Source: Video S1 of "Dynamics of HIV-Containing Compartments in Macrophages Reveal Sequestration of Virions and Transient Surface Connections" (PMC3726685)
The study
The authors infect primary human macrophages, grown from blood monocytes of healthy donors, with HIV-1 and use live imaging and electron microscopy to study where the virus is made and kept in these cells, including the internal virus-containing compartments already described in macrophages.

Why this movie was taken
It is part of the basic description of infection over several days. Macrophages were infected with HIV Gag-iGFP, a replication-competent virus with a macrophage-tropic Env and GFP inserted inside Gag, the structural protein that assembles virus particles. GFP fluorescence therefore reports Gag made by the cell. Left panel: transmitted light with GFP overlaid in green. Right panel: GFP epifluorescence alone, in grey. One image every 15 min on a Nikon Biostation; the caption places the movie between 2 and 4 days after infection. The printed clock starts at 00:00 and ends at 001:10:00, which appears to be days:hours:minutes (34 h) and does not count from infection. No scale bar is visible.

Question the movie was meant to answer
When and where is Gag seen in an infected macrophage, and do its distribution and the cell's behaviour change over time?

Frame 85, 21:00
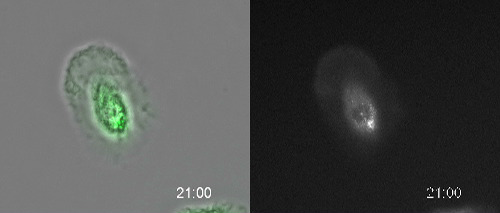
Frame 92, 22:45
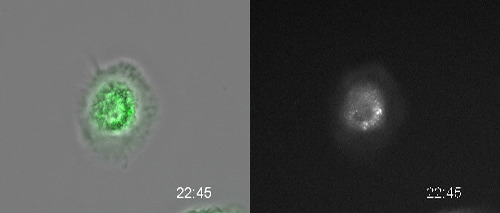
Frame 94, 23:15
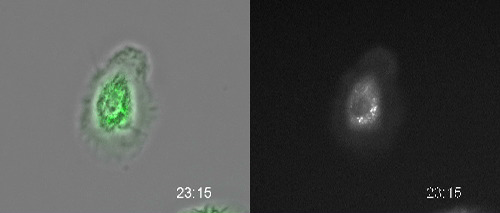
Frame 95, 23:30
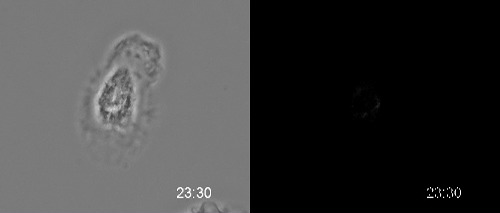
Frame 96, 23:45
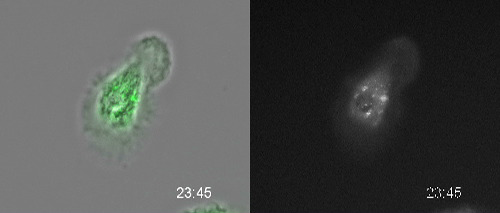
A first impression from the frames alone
The Gag store repeatedly gathers and comes apart within 15-30 minutes. Seen: a compact cluster at 21:00 spreads along the flank by 21:15. Separate bright spots at 24:15 give way to a row by 24:45. A cluster at 27:00 becomes a band at 27:30, a convoluted mass is present at 31:00, a patch at 32:00, and finer puncta at 33:00-34:00. Known: virus-containing compartments in macrophages can be interconnected and surface-connected. Inference: the store behaves like linked or clustered mobile membranes, not one fixed vault. Compartment fusion and fission, cytoskeletal clustering or shape change of one connected compartment could each explain it. Cell turning and focus contribute an unknown share in widefield.

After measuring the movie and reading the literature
HIV store mostly holds, with brief regrouping bouts
In one infected macrophage, the bright deposit of HIV Gag beside the nucleus stays on one side of the cell in 49 of 53 pictures and changes arrangement in a few short bouts, but a single flat view cannot tell true regrouping from tilting.

The decisive test, a z-stack separating regrouping from tilting, cannot be run on this single-plane movie of one macrophage. What follows is limited to that cell.

HIV Gag in macrophages collects in internal virus-containing compartments. The first reader proposed that the collected Gag repeatedly gathers and comes apart within 15-30 minutes. The named appearances are there: a blob at 20:45-21:00 lies along the flank by 21:15-21:30; a blob at 27:00 becomes a band at 27:30, rim spots at 28:00-28:30 and a compact body at 29:00; a patch at 32:00 is a string by 32:45. Compactness varies far more than noise (0.32-0.72 against about 0.006).

Counting narrows the claim. The cluster's bearing parts from the core axis by over 40 degrees in 3 of 47 steps of 15 min and 10 of 46 of 30 min. The brightest body hardly moves within the core in 30 of 51 steps, in 7 of 7 steps of the quiet frames 117-124, and stays near its place for 2.5 h and 4 h at a stretch; its jumps fall into about five bouts. The store lies in one sector in 49 of 53 frames. Diffuse Gag before the store formed was also asymmetric, less so and on another side (10 of 16 frames), so cell shape may contribute.

In-plane turning and blur do not explain the best bouts, although the nucleus is faint in several of those frames. Tilting remains open at about 30%, most of all in the last frames where the cell flattens. Cause is untested: the puncta pattern changes slightly more when the outline changes (rho 0.34), compactness does not (rho 0.01), and a store opposite the lamella is not supported. The number of turning points depends on threshold.

The proposed linked membranes are not shown. In Fig. 2A a bleached part of one store does not refill in 5 min, which argues against freely mixing Gag between parts but does not test membrane continuity. Video S5 shows one merger with stretching and rounding and no separation. Fig. S1 shows multi-body Gag clusters in other cells.

The paper says the compartments are in motion and fuse, and shows two late states of this cell in Fig. 1A; it does not count regrouping. The nearest study, PMC3751737, reports Gag-GFP stable for over an hour and dispersal by actin drugs. The long quiet periods agree with it. What remains new is a few undrugged bouts in one cell: ordinary behaviour, low interest.

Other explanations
1) Projection: a store of constant 3D form tilts or changes depth as the core rounds and flattens, about 30%. FOR: core area 1366-3652 px and phase sharpness from 11-14 to about 4 at the end; the nucleus fades in and out; several bouts (84-88, 107-111, 131-134) coincide by eye with protrusion or flattening. AGAINST: in-plane axis turn is small in 84-87 and 109-112; blur fails. Out-of-plane tilt was not testable.
2) Cycles of true fusion and fission, about 12%. FOR: fusion reported and shown in Video S5. AGAINST: 0 separations in the material opened; puncta identity is not followed at 15 min (correlation 0.43).
3) Lamella position sets the store position, under 5%. Looks true at 84-88 and 130-134, but mean cosine 0.16 is inside the circular-shift null (mean 0.20, 0.09-0.29); GFP-outline version 0.86 versus null mean 0.83 (0.69-0.92). Both outlines were pulled by retraction fibres, so this test is weak.
4) Noise or display fault: rejected except frame 95.

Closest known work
Nearest opened: PMC3751737, BMC Biol 2013. Gag-GFP accumulations 'appeared stable for over one hour without any significant rearrangements', with occasional changes in distribution; networks of joined vacuoles, most cells with one; actin drugs disperse them from 20 min. SAME: lasting multi-part store, stable for an hour or more (here 97-107 and 111-127). DIFFERS: a few bouts of rearrangement without drug, in replication-competent infection, over 13 h, one cell.
PMC3726685 (source, opened): in motion, fusion, but no regrouping count.
PMC2267008 (opened): little Gag movement between surface and interior in isolated macrophages, rapid relocation to T-cell contacts; no T-cell contact visible here.
PMC5298340 (opened): added particles gather centripetally, live 3D.
PMC11925468 (opened): added particles and CD98 tubules coalesce near the nucleus.
PMC2743285 (abstract only): tubular network by EM.
PMC2965768 (abstract only): Gag at the rear of polarised T cells.
LEFT AS NEW: only the description of undrugged regrouping bouts between stable hours, in one cell.

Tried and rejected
1) First compactness measure included the printed clock and neighbour cell; redone cropped. 2) Lamella opposite store: within null in both versions. 3) Affine correlation including outline (0.73 at one frame, 0.48 at 16) overstates stability; replaced by high-passed correlation. 4) Compactness change versus shape change: none (rho 0.01). 5) Compactness versus phase focus: none (rho 0.16, p 0.27). 6) Regular cycles: count depends on threshold, and the 117-120 swing is not a break-up because the body stays. 7) My earlier wording that the bearing is generally independent of the core axis is narrowed: 3 of 47 steps at 15 min, 10 of 46 at 30 min. 8) Side-keeping as special to the store: weakened by the diffuse-Gag control, 10 of 16. 9) Noise ceiling of 0.99 is one-sided and likely too high.

